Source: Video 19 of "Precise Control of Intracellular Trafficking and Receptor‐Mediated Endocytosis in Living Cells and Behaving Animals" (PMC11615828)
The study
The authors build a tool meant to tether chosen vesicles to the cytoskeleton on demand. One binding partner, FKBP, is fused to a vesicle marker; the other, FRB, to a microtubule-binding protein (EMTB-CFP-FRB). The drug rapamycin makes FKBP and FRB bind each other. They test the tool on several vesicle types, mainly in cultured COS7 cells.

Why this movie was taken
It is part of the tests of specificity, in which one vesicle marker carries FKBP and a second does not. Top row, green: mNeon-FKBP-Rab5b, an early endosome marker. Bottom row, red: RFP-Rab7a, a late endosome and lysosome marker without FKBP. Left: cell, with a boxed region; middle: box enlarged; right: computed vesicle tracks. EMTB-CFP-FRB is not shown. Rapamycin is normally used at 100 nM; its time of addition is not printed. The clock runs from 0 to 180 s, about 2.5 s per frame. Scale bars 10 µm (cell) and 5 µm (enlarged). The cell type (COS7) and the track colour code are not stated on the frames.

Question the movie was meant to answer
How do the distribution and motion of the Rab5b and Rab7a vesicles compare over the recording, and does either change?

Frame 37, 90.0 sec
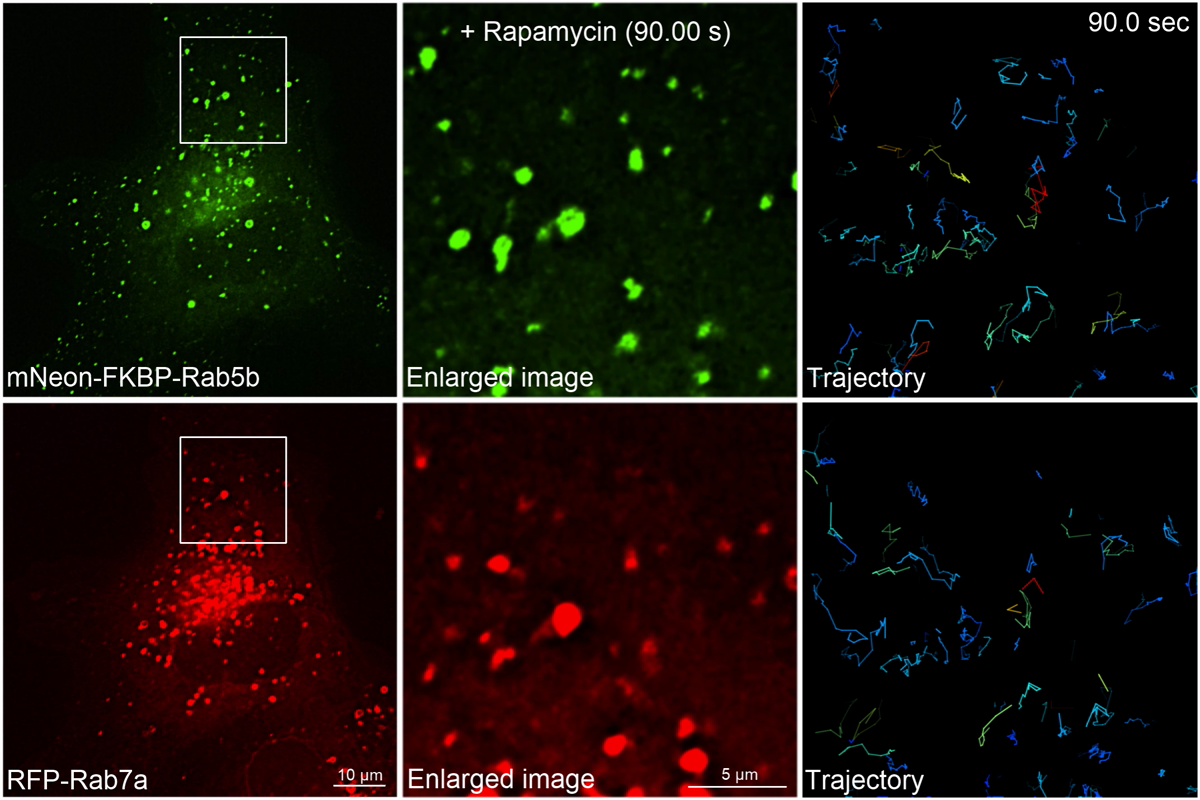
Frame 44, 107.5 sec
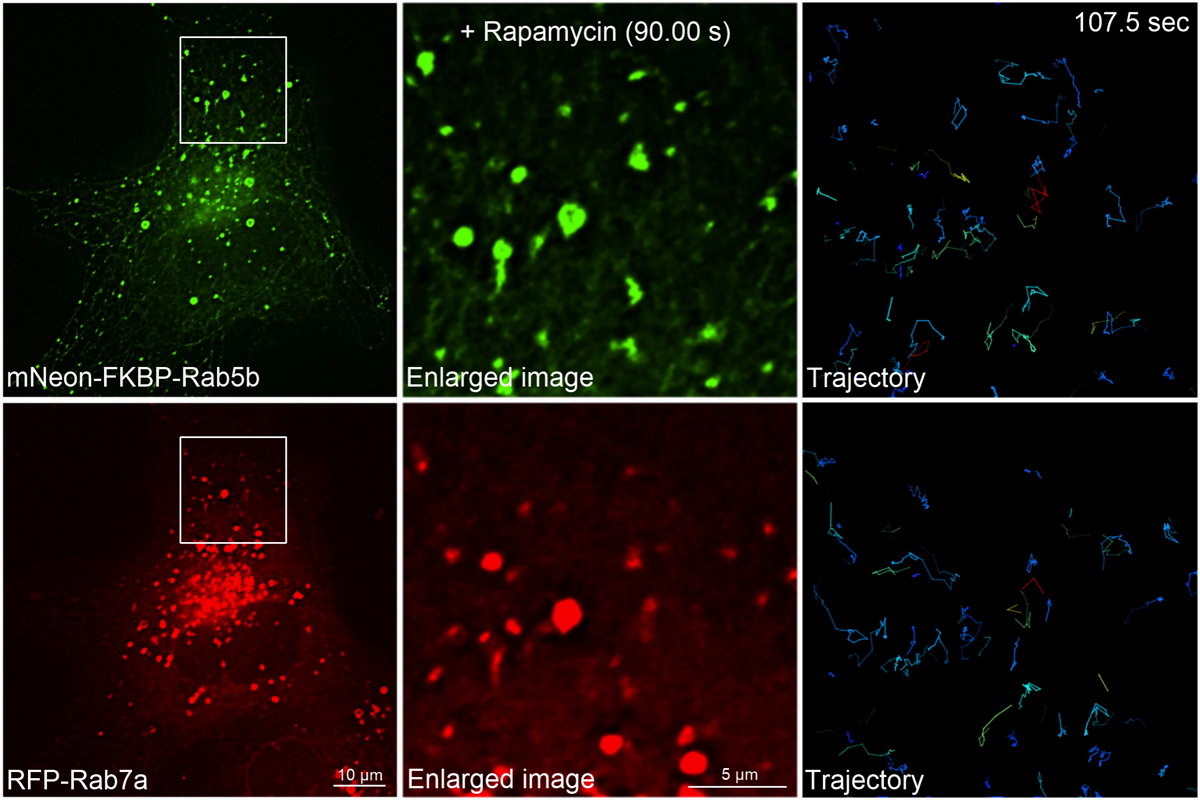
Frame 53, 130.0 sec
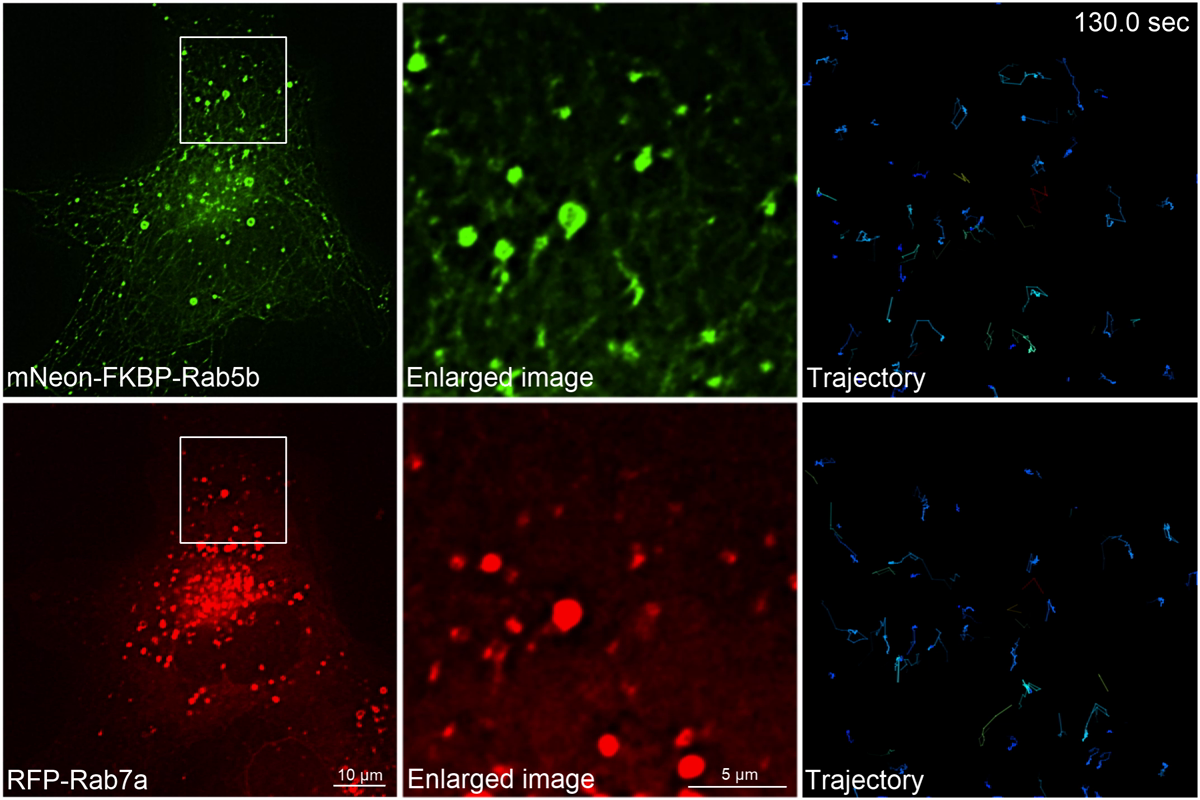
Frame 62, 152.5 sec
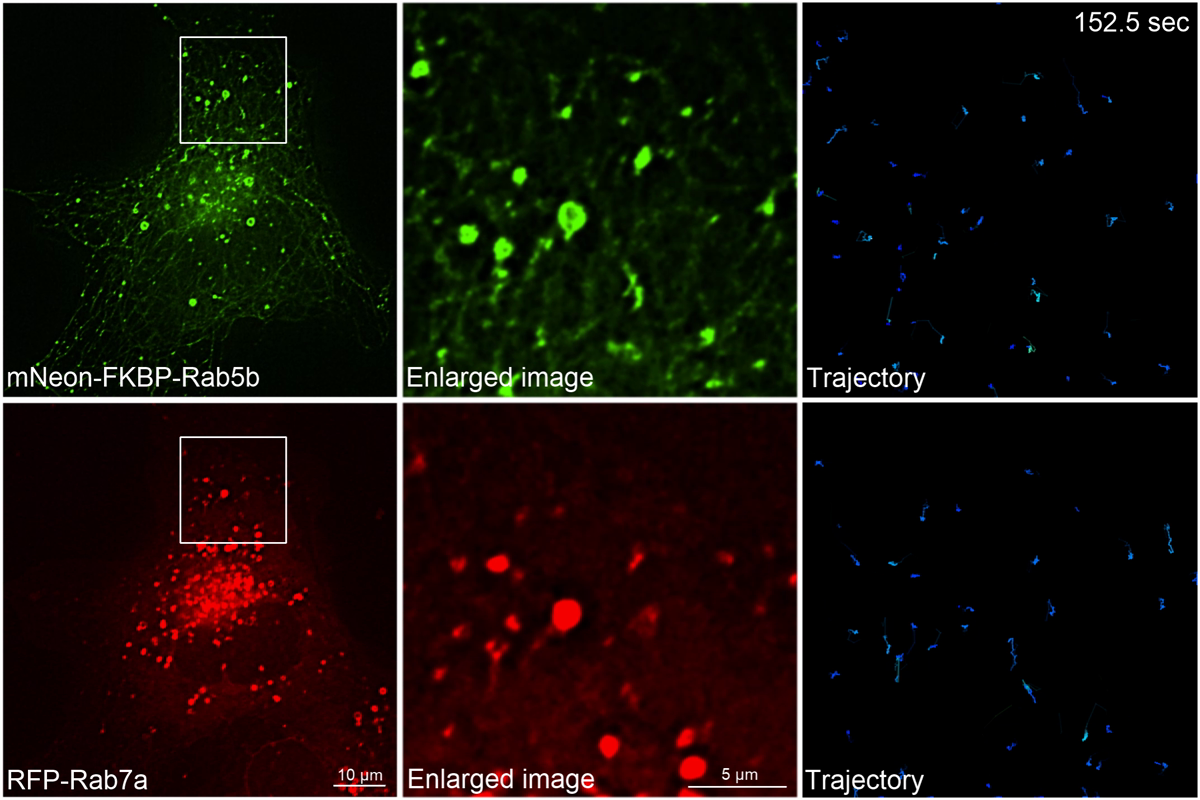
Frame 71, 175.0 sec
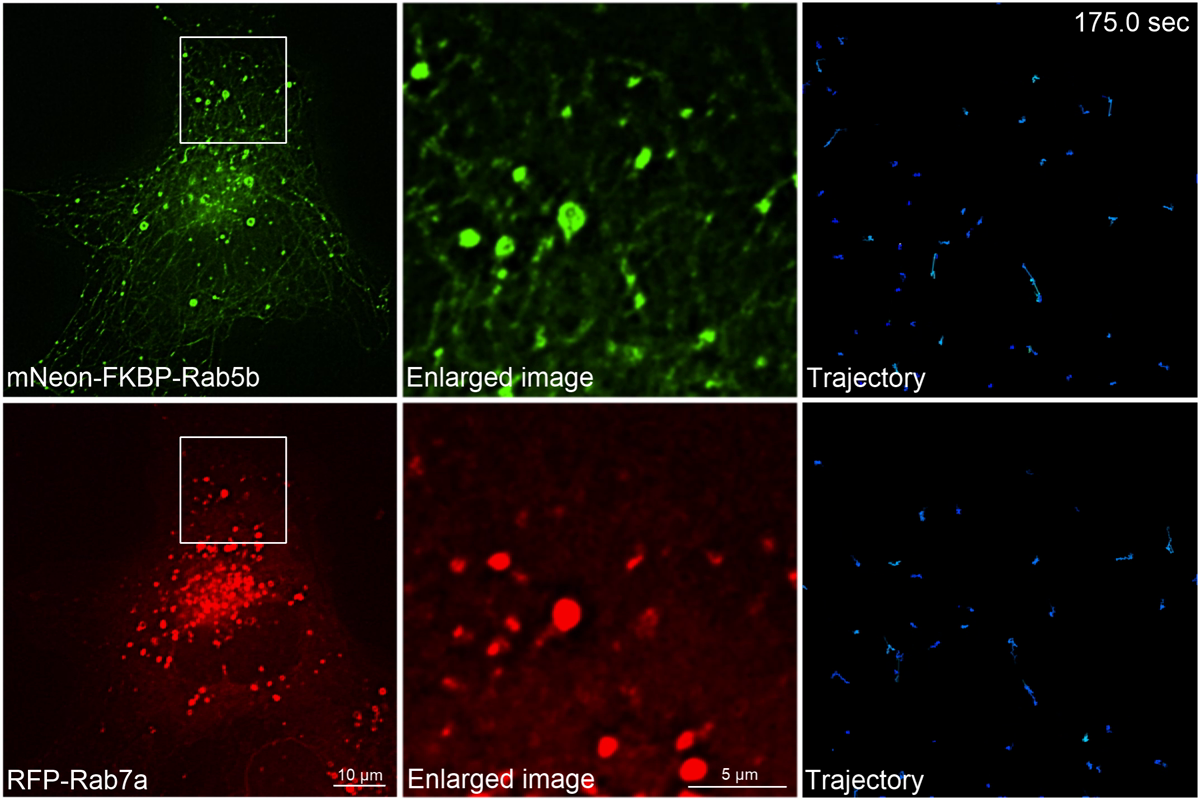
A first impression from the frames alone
Rab7a late endosomes without FKBP stop as fast and as fully as the tethered Rab5b endosomes. Seen: within about 10 s of rapamycin the mean step per 2.5 s falls from about 0.25 to 0.07 µm for both markers in the enlarged region. Rab7a tracks shrink to knots although Rab7a never joins the filaments. Rab7a vesicles in the apparent neighbour keep moving, so a general drug, focus or imaging effect is unlikely. Known: Rab5 and Rab7 can share a maturing endosome. Inference: pinning early endosomes holds much of the connected endolysosomal system through shared membrane, contacts or tethers. Recruitment specificity and motion specificity would then be different things. Vesicles with no detectable Rab5b nearby also stop, so plain co-labelling may not be enough.

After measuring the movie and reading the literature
Untagged late endosomes stop with tethered early endosomes
In the one cell filmed here, pinning early endosomes to microtubules also stopped most late endosomes, including 31 of 40 tracked ones with little or no visible tag, which does not fit the source paper's statement that untagged vesicles keep moving.

What could not be tested comes first: the movie shows one cell, and none of the five other movies opened tracks Rab7a with FKBP-free Rab5b or soluble FKBP. The cause is therefore inferred.

Rapamycin links FKBP-Rab5b endosomes to EMTB-FRB microtubules. Rab7a carries no FKBP, yet stops almost together with Rab5b: in the enlarged box median steps fall from 0.18 to 0.07 µm and from 0.20 to 0.07 µm, and tracking-free correlation agrees. Across the cell, outside the bright perinuclear cluster, Rab7a falls from 0.137 to 0.036 µm while unmatched vesicles in the apparent neighbour keep moving. Eleven neighbour vesicles matched through the drug did fall, not significantly, so that control is imperfect.

The headline is not new. The text states it and Figure S15c plots it over 13 cells, using this cell as example. The authors explain it by overlap, and Figure S16 says FKBP-negative Rab7a vesicles are spared. This movie disagrees in part. S16's example appears to be the same cell; inside its box two small negative vesicles do keep wiggling. Elsewhere, Rab5b-poor vesicles slow from 0.182 to 0.070 µm (n=16, p=0.0006), with no fall in a pre-drug control, and 31 of 40 dim vesicles, or 24 of 25 mobile ones, slow by more than 40%. Weaker sorts were less clear: box only n=7, p=0.078; one faint class p=0.15.

In S20, tag-poor LAMP1 vesicles also slow (n=24, p=5e-5), but the intermediate class does not (p=0.76). In S16 and S17 the untethered marker keeps moving. S18 has too few tag-poor vesicles.

The likeliest reason is that dim vesicles are not truly tag-free. Rab7a vesicles here carry a faint green excess that the neighbour's lack, and few bonds may hold a vesicle. Against this, 6 of 7 vesicles with almost no excess stop, stopping does not rise with green, and the small post-drug stack shows no peak. Soluble FKBP-Rab5b coating microtubules remains possible, though S17 forms filaments without stopping peroxisomes. Contact-based coupling, the first reader's idea, is less favoured: the nearest bright Rab5b is usually over 1 µm away.

So the observation holds; the network interpretation is one of several. What remains beyond the source is narrow: in this cell, arrest reaches vesicles that look tag-free, which makes visible negativity a poor test of specificity. Raw two-channel data from more cells, and soluble mNeon-FKBP with tracked Rab7a, would decide.

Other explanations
1) Changed tracks or cytoplasm (about 22%): soluble FKBP-Rab5b coats or crosslinks EMTB microtubules and stalls motor cargo. For: filaments appear as motion falls; dim vesicles far from Rab5b stop. Against: S17 also forms green filaments while peroxisomes keep moving, and TGN38 vesicles move in S16; peroxisomes may report motor transport poorly. Needed test, not available in the movies opened: soluble mNeon-FKBP with tracked Rab7a.
2) Physical coupling by contacts, tethers or ER (about 15%), the first reader's idea. For: the stop extends beyond visible overlap. Against: nearest bright Rab5b usually 1-5 µm away; dim Rab5b and ER were not measurable.
3) General rapamycin, focus or timing effect (about 7%): unmatched neighbour vesicles keep moving and S16/S17 markers keep moving; but matched neighbour vesicles fell non-significantly (n=11), and the neighbour's EMTB-FRB is unknown.
4) Tracking, survivorship or regression (about 6%): pre-drug control shows no fall and tracking-free correlations agree, but counts are small.

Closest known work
Nearest, opened: PMC11615828 (the source). Same construct, movie and bulk result; differs in saying FKBP-negative Rab7a vesicles are spared. What is left as new: in this cell most Rab5b-poor Rab7a vesicles stop. PMC4065388 (passages read): Rab5/Rab7 double-positive endosomes in live CV-1 cells and a caution about aberrantly large endosomes on Rab overexpression; no tethering. Not opened, abstract in search only: PMC7239660 (Rab5 drives Rab7 activation) and PMC9845747 (review of endosome motility). From memory only: light-induced Rab clustering (IM-LARIAT), not found by the searches.

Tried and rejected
Drift or focus jump; bleed-through (neighbour red vesicles about 0 green excess); regression to the mean (pre-drug control, mobile subset 0.218 -> 0.243); bright overlap alone and nearness to a bright Rab5b spot. Green sorting after the drug was set aside because filaments raise local green. Eight keyword searches in the open subset returned titles and abstract openings only and showed no test of indirect arrest; this is weak evidence of absence. Tests that could not be run: FKBP-free Rab5b with tracked Rab7a, soluble mNeon-FKBP with tracked Rab7a, more cells.

